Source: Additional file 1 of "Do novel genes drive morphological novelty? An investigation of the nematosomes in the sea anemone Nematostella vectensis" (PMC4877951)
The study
The authors re-examine nematosomes, small multicellular bodies containing cnidocytes (stinging cells) that are found inside adult polyps of the genus Nematostella and derive from the mesenteries (internal tissues of the body cavity). They study their formation, cell types, possible functions and gene expression.

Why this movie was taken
It introduces nematosomes in the intact living animal. One live adult polyp of Nematostella vectensis is filmed in the pharyngeal region; tentacles are also in view. No experimental treatment, stain or fluorescent marker is described for it; the frames show a pale, translucent animal with an orange-brown part, on a dark background. It is a single view, with no panels, labels, clock or scale bar. Frame interval, total real duration, scale and the microscope used for this movie are not stated. About half of the stored frames are duplicates.

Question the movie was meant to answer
Where can nematosomes be seen in a living adult polyp, and how do they behave there, if they change at all, during the recording?

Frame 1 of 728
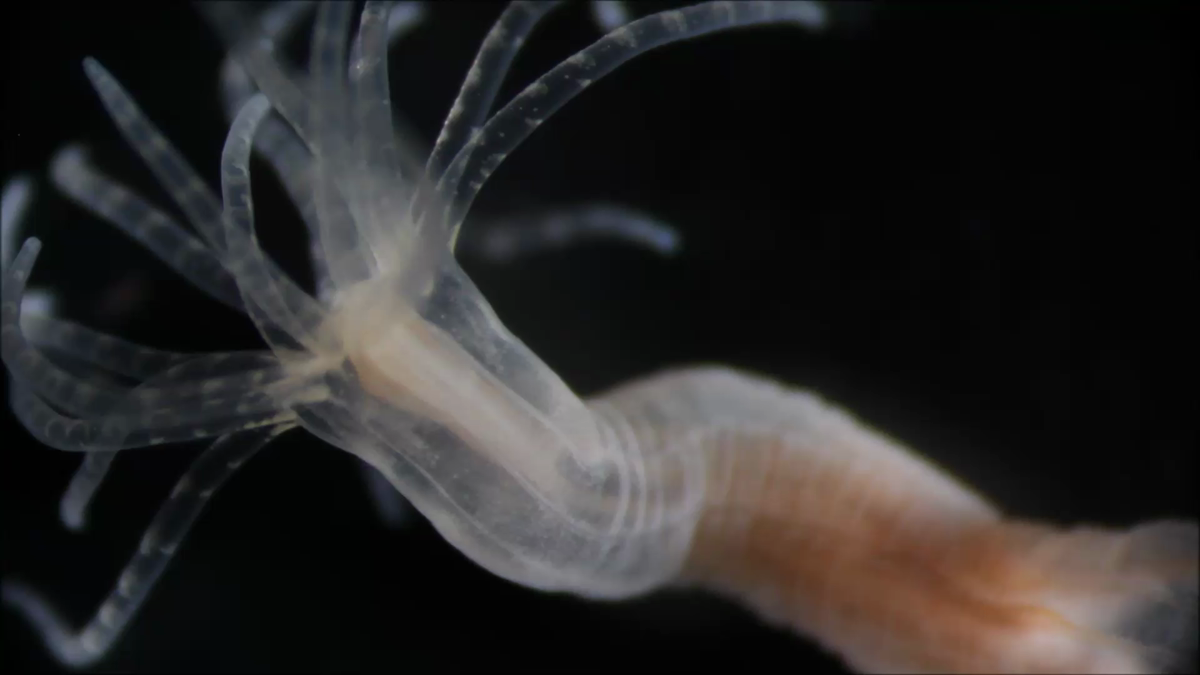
The animal is a Nematostella polyp, essentially a two-layered, water-filled tube. The mouth leads into a pharynx, a sleeve hanging inside the single body cavity, which serves as both gut and circulatory space and continues into the hollow tentacles. Eight mesenteries, carrying muscle, digestive tissue and gonad, run inward from the column wall. From other work, nematosomes bud from the mesenteries as small ciliated balls of cnidocytes and other cells, then travel in the cavity fluid, their own cilia and those of the gut lining keeping them moving. The movie asks where these bodies can be seen in an intact adult and whether they move.

The polyp is now relaxed and inflated: its tentacles are stretched out and the wall around the pharynx is thin enough to see through, as expected when muscles press gently on trapped fluid. The pharynx shows as a dense rod with clear fluid space around it. Below it the column bends and its wall is thrown into rings, probably from local muscle shortening, and the trunk is too opaque to see into well. Pale flecks dot the tentacles and the area around the pharynx, but some are probably wall markings. Only independent movement would identify drifting nematosomes.

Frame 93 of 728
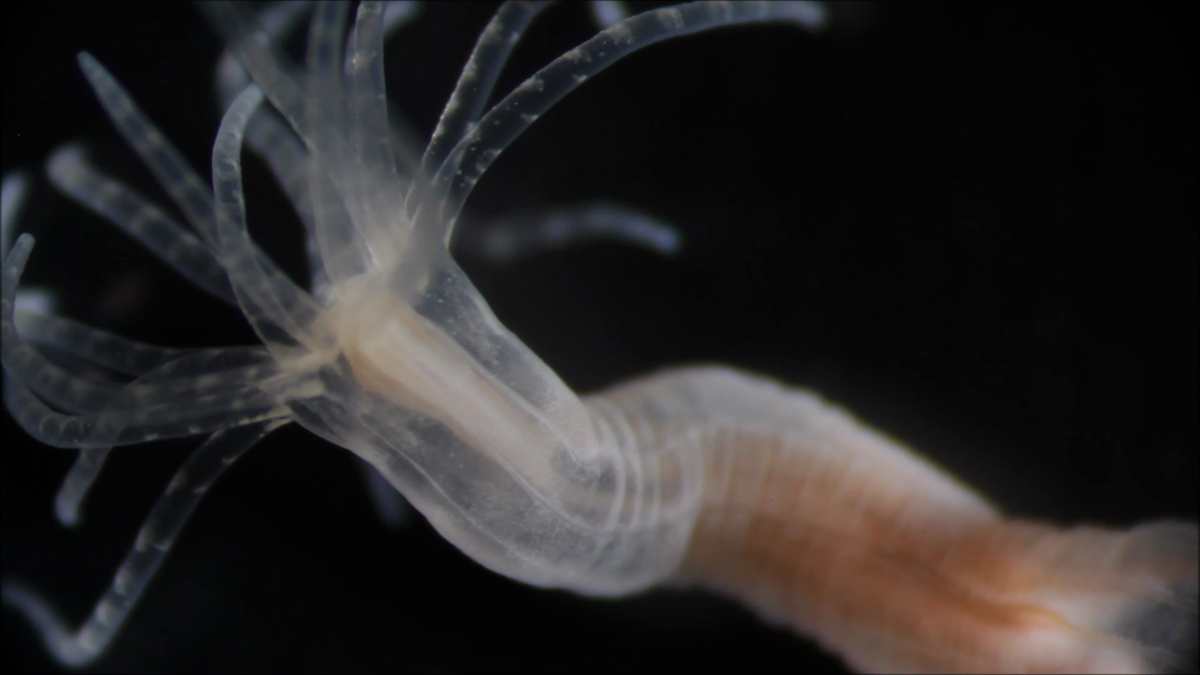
The polyp's nematosomes are already circulating while its body barely moves. In the clear space between pharynx and body wall, beneath the base of the long arched tentacle, small round bodies about a sixth of a tentacle width across move on their own paths. One travels toward the crown, slows below the tentacle bases between frames 21 and 45, then curves round and heads back along the pharynx by frame 65. Others stream toward the crown past spots that keep their place in the wall. Inside the arched tentacle similar bodies move both tipward and baseward. Most go one to four tentacle widths in this interval. Their size, roundness and place in the cavity fluid make them very probably nematosomes; whether their own cilia or the gut lining's drive them cannot be seen.

The polyp stays inflated. Mouth and pharynx advance together by about a fifth of a tentacle width, almost along the pharynx's own axis, and the nearest rings follow by less while the trunk stays put. Slow lengthening at the ringed region explains this better than a sway of the head, probably through relaxing longitudinal muscle under fluid pressure. The tentacle bands keep their spacing and ride with the wall.

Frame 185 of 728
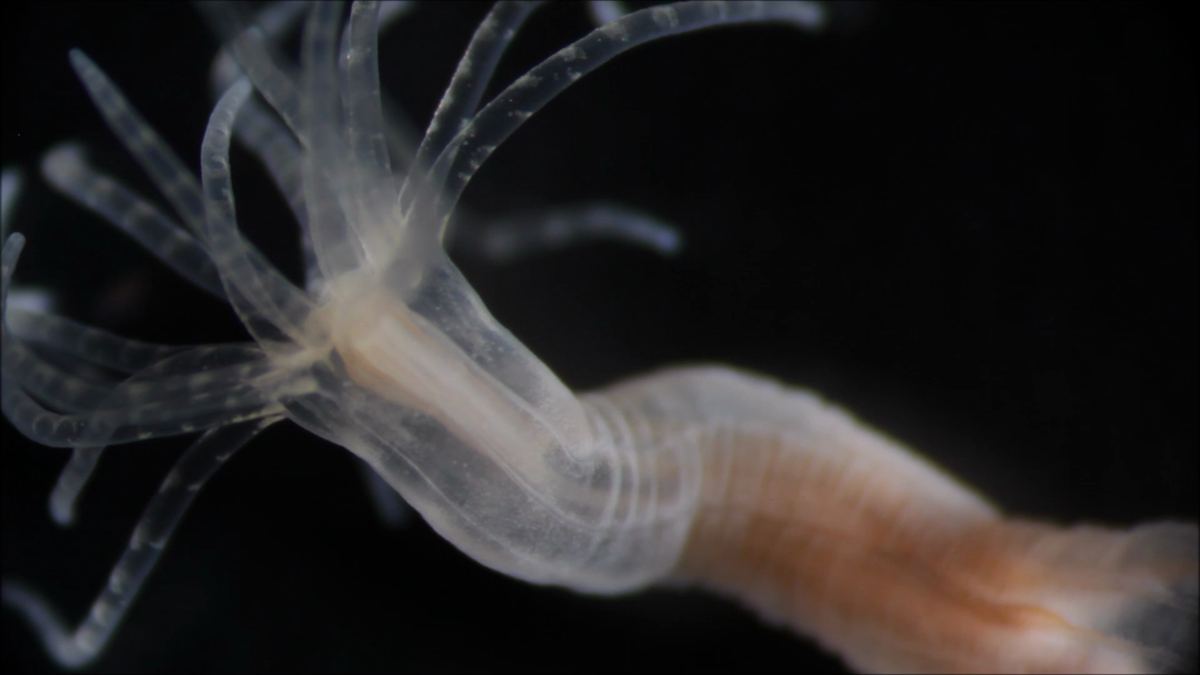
Nematosomes run in two opposed streams inside the long arched tentacle. Along the side facing the mouth, bodies move down toward the crown; along the side facing the trunk, others move out toward the tip, and between about frames 113 and 149 bodies from the two streams pass each other. Most cover two to four tentacle widths in the interval, while the bands and a few fixed points beside them keep their places on the wall. Two lanes in one blind-ended tube fit a loop of fluid driven by ciliated lining; cilia-driven two-way flow is known in the tentacles of black corals [PMC13319206], but no cilia are resolved here. The bodies' own cilia could add to it.

Beside the pharynx most bodies again head toward the crown, with a few turning back close to the pharynx, so pharyngeal space and tentacles look like parts of one circulation.

The polyp stays inflated and its oral end advances by another fifth of a tentacle width. The pharynx's inner end moves just as far as the mouth and the rings spread slightly, so the column is lengthening below the pharynx rather than bending around it. The tips of the lowest and long arched tentacles nearly hold their places, probably resting on or clinging to the dish, and their shafts take up the movement.

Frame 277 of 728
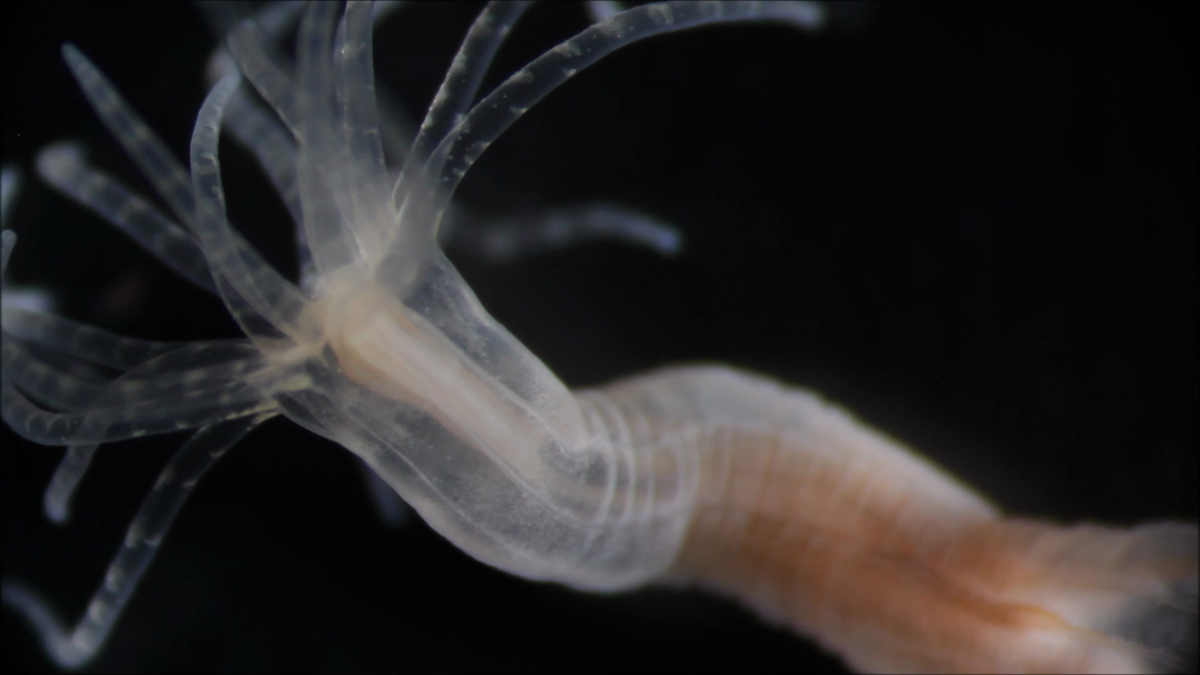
A nematosome reverses inside one of the leading-side tentacles, showing that these bodies enter more than the long arched one. Already moving out along one side of the lumen at the start of the interval, it slows near frame 203, swings across and returns along the opposite side toward the crown by about frame 233, while a fixed wall point beside its path does not move. A turn partway along suggests that fluid, or a swimming body, can recirculate near the base without reaching the tip.

The two-lane traffic in the arched tentacle goes on, and in the space beside the pharynx the tracked bodies nearly all head toward the crown, most of them two to four tentacle widths in the interval. The stream is therefore persistent rather than a single stirring event.

The polyp's oral end advances by a further fifth or so of a tentacle width, mouth and pharynx together and without change in pharynx length or tilt. The trunk holds still and the rings between them spread a little more. Steady lengthening without narrowing waves or tentacle withdrawal still fits gradual relaxation of longitudinal muscle, though outside traction is not excluded. The lowest tentacle's tip and the arched one's far tip barely shift, and the tentacle bands keep their order.

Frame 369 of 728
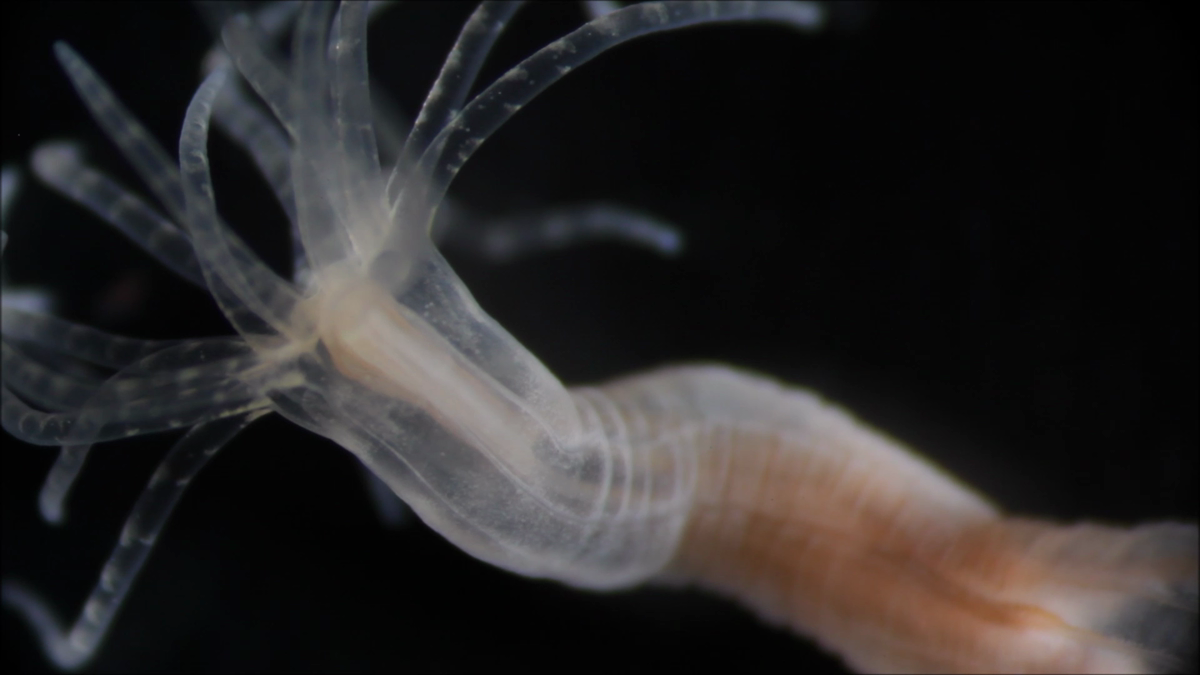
Nematosomes keep streaming toward the crown through the space beside the pharynx, on both of its visible sides. One bright body enters the clear pocket from below near frame 281 and moves steadily crownward beside the pharynx, covering more than a tentacle width by frame 341 while nearby wall spots stay fixed. A minority travel the other way, mostly close under the tentacle bases, where the outgoing stream appears to turn back. The pattern resembles a loop: up the column, then partly into tentacles and partly back. The opaque crown hides the junction itself, so passage from column to tentacle is inferred.

The arched tentacle still carries bodies out along its trunk-facing side and back along its mouth-facing side. Sharing a direction within each lane favours moving fluid over independent swimming, although both may contribute.

The polyp stays inflated, its mouth and pharynx moving forward together by about a fifth of a tentacle width with no measurable tilt. The trunk stays still and the ringed region opens slightly, so slow column lengthening continues. The lowest, long arched and rear tentacles keep their tips nearly in place, so their shafts bend or straighten as their bases move.

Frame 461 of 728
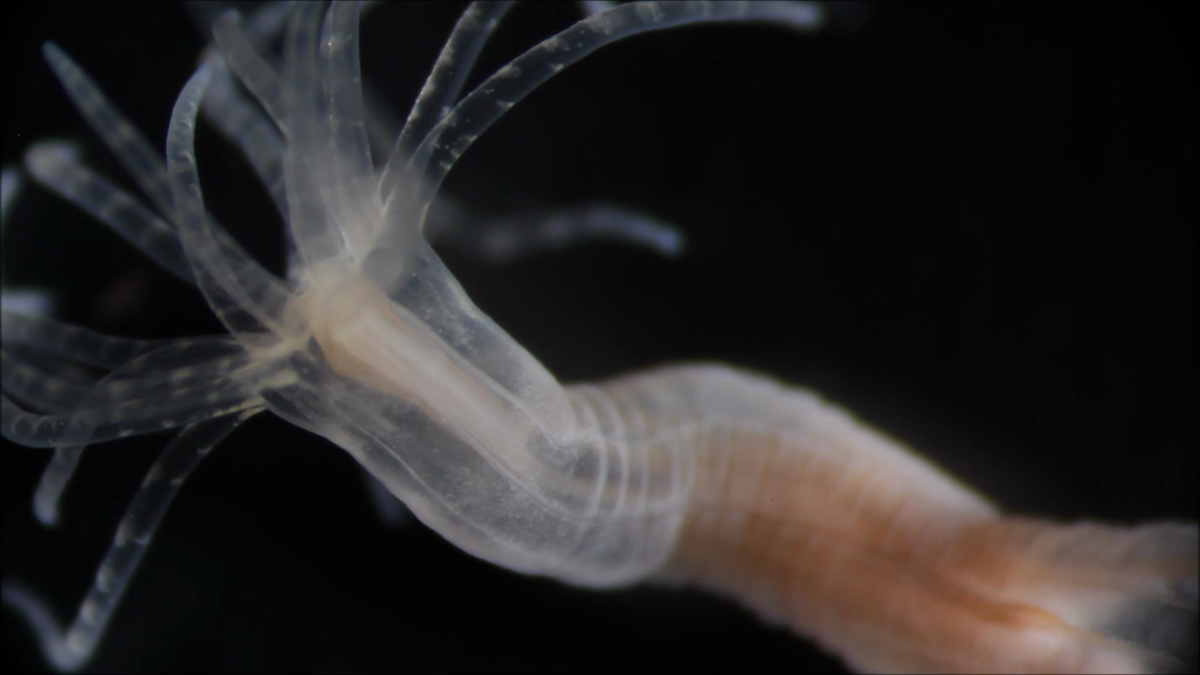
The nematosome circulation holds the same directions. Beside the pharynx, on the arched tentacle's side, most tracked bodies move toward the crown and only a couple go back, typically covering two to three tentacle widths in the interval. In the arched tentacle, bodies still travel out on the trunk-facing side and return on the mouth-facing side, some faster than those in the column. Neighbours in the same lane differ in speed, as expected for bodies at different distances from a ciliated wall, or with swimming of their own. These points are too consistent in direction to be wall spots passing in and out of focus.

The polyp remains inflated and its oral end advances in small, even steps, about a fifth of a tentacle width in all. The pharynx moves bodily with the mouth, without bulging or shortening, so there is no sign of swallowing. The rings continue to separate while the trunk is still, which keeps gradual lengthening of the column as the best reading.

One curled leading-side tentacle moves its tip further than the crown, by about a third of a tentacle width, so it is also swinging or uncurling itself. The lowest, long arched and rear tips remain nearly in place; contact with the dish is likely but not visible.

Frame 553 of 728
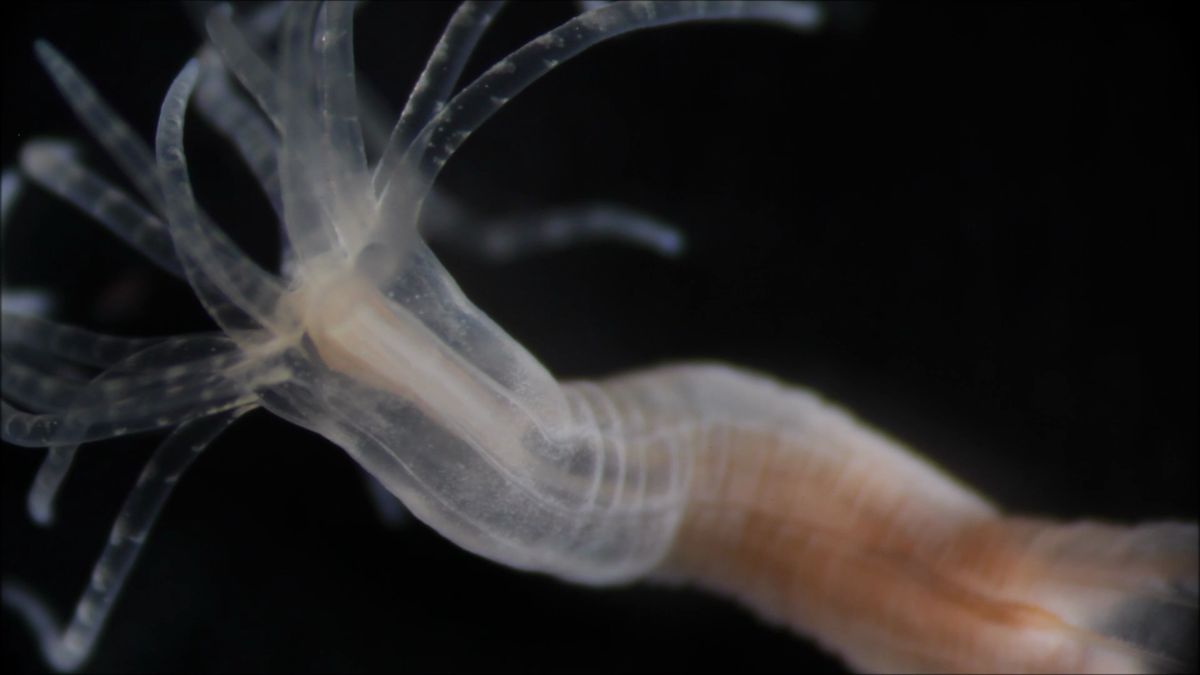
The nematosome stream beside the pharynx is especially easy to follow now. In the clear pocket below the long arched tentacle, a bright body moves crownward by nearly a tentacle width between frames 465 and 485, and most others there take the same direction, while a crust of fixed wall spots stays behind them. The changing arrangement of points is therefore real traffic and not an effect of focus. More bodies are present in the pocket toward the end of the interval than in its middle, as expected when separate bodies arrive at irregular spacing.

In the arched tentacle one body runs out along the trunk-facing side while another comes back along the mouth-facing side, each covering roughly four to five tentacle widths in the interval. That is more than twenty times the advance of the crown, so body movement cannot account for it. Ciliary fluid transport is the likely drive, with the bodies' own cilia a possible helper.

The polyp stays inflated and relaxed. Its mouth and pharynx go forward together by about a fifth of a tentacle width, the rings open slightly further, and the trunk and the rear tentacle's tip do not move.

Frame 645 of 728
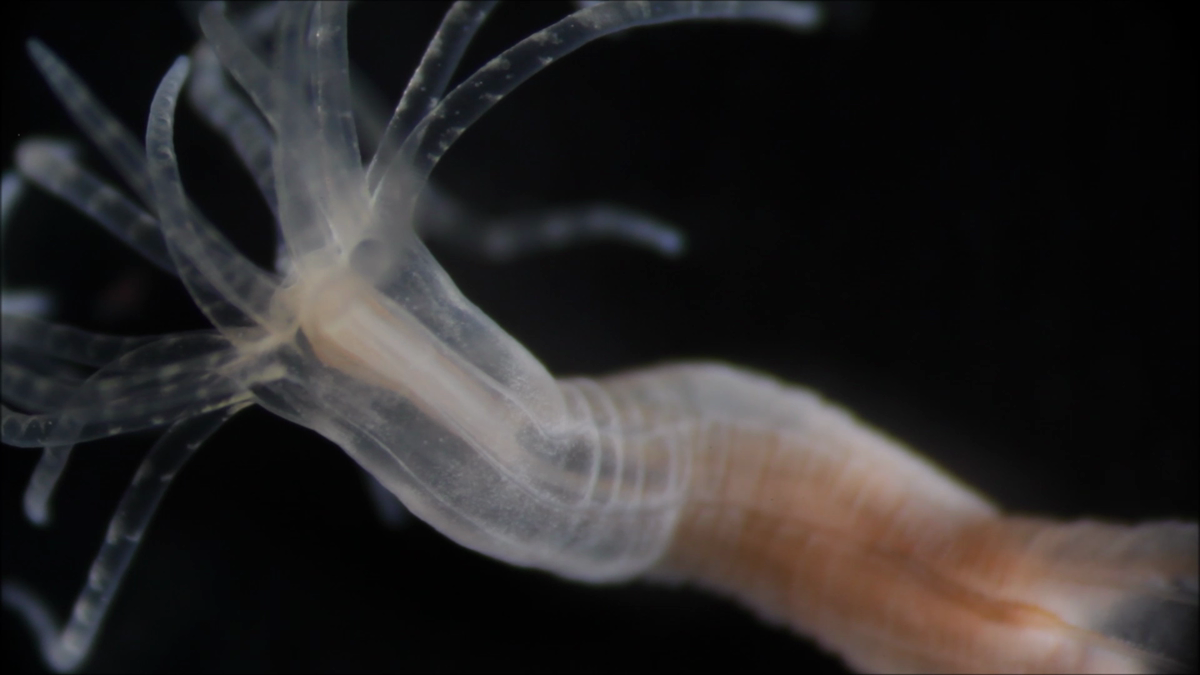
A nematosome again turns round inside a leading-side tentacle. It moves out along one side until about frame 605, crosses the lumen and returns toward the crown along the other side by frame 637, repeating a path seen earlier in the same tentacle. A repeated turning place suggests a standing eddy near the base rather than a chance change of heading.

In the clear pocket beside the pharynx, bodies move crownward along the wall side between frames 561 and 621, and a few close to the pharynx creep back away from the crown. The cluster thins toward the end as bodies leave or drop out of focus; fixed wall spots remain. The arched tentacle keeps its outward and inward lanes, and moving bodies also show in the base of the tentacle next to it. Nematosomes are therefore reaching at least three tentacles.

The polyp remains inflated, its mouth and pharynx advancing together by a little under a fifth of a tentacle width. The rings spread slightly, while the trunk and the rear tip hold still and the lowest and arched tips barely shift. Slow column lengthening continues, most likely by relaxation of longitudinal muscle, though muscle itself is not visible.

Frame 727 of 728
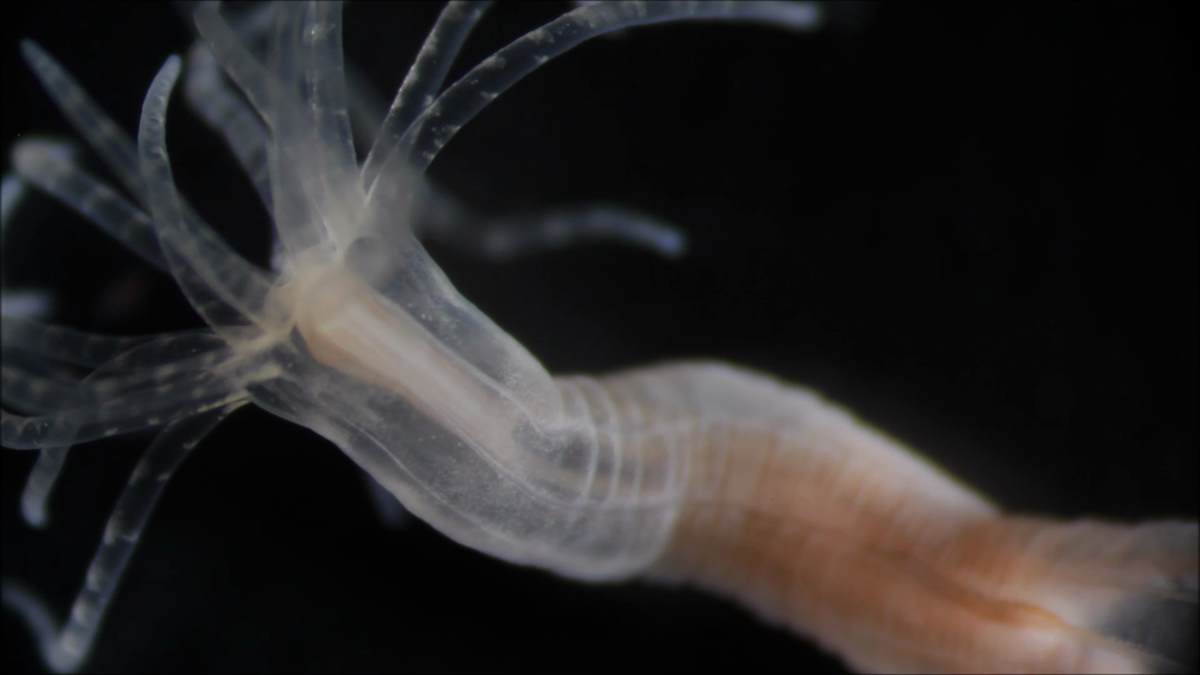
Nematosomes keep circulating to the end of the recording. On the leading side a body climbs past the pharynx toward the tentacle bases between frames 686 and 714, covering about a tentacle width, and joins another in the dark opening below a tentacle. Others cross the neighbouring clear compartment, and fewer remain in view there by frame 727. In the arched tentacle one body moves out about three tentacle widths on the trunk-facing side from frame 669 on, while others return on the mouth-facing side. Fixed spots and wall bands keep their order throughout, so these are travelling bodies rather than wall marks coming into focus.

The polyp ends inflated, with its mouth and pharynx advanced by a little under another fifth of a tentacle width and its rings slightly further apart. The trunk stays put. No contraction, swallowing or withdrawal has occurred, so the animal has simply gone on lengthening.

The movie thus places very probable nematosomes around the pharynx and inside several tentacles, carried in steady, opposed streams. Real speed is unknown because neither frame interval nor scale is given; cilia are not resolved, and nothing shows nematosomes forming or discharging.

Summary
The polyp is a two-layered, water-filled tube whose one cavity surrounds the pharynx and extends into the hollow tentacles. From other work, nematosomes carry cilia and move actively in this fluid [PMC13354778]. The real duration is unstated, so times are frame numbers.

From frame 1 to 727 small round bodies, very probably nematosomes, circulated without pause. Beside the pharynx most moved toward the crown, and some turned back just below the tentacle bases. In the long arched tentacle they moved tipward along the trunk-facing side and baseward along the mouth-facing side. In a leading-side tentacle bodies went out, turned and came back, for example near frames 203 and 605.

Meanwhile the polyp stayed inflated, without withdrawal, swallowing or a travelling contraction. Mouth and pharynx advanced together by about one and a half tentacle widths, nearly along the pharynx's axis and with only about one degree of tilt. The trunk stayed put and the ringed region between them lengthened by roughly a quarter, probably through relaxation of longitudinal muscle.

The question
The movie answers it. Nematosomes can be seen where the wall is thin: in the clear space on both visible sides of the pharynx and inside several tentacles. The opaque trunk reveals little.

They move continuously and can be followed one by one, commonly one to five tentacle widths per 92 frames, ten or more times the advance of the crown. Clear examples are the turn beside the pharynx at frames 21–65, opposed bodies passing in the arched tentacle at 113–149, and the return trip in a leading-side tentacle at 573–637. Fixed points and wall bands beside these paths stay in place, so focus or body movement does not explain them. The pattern does not visibly change; only the number of bodies in view varies.

Limits remain. Identity rests on size, shape and location, so some could be other particles. Passage from column to tentacle is hidden by the crown. Real speed, ciliary beating, formation and discharge are not shown.

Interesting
First, two opposed lanes share one tentacle lumen. Of 33 bodies tracked there, 16 went tipward and 17 baseward, with few exceptions on opposite sides. Cilia-driven two-way flow is known in the tentacles of black corals [PMC13319206], and the same is likely here. Confidence is high for the lanes, moderate for ciliary flow. Passive beads beside nematosomes would separate carriage by flow from swimming.

Second, crownward movement beside the pharynx and tipward movement on the tentacle's trunk-facing side could be one continuous loop, returning along the mouth-facing side and the pharynx. This might place stinging and phagocytic cells near captured prey. Confidence in a continuous loop is moderate to low. Following labelled nematosomes across the crown would test it.

Third, several tentacle tips nearly hold position while their bases move: the rear tip does not move, and the arched tip slips by about a third of a tentacle width. They may cling with cnidocytes or simply rest on the dish. Side-view imaging and gentle water flow would distinguish these.

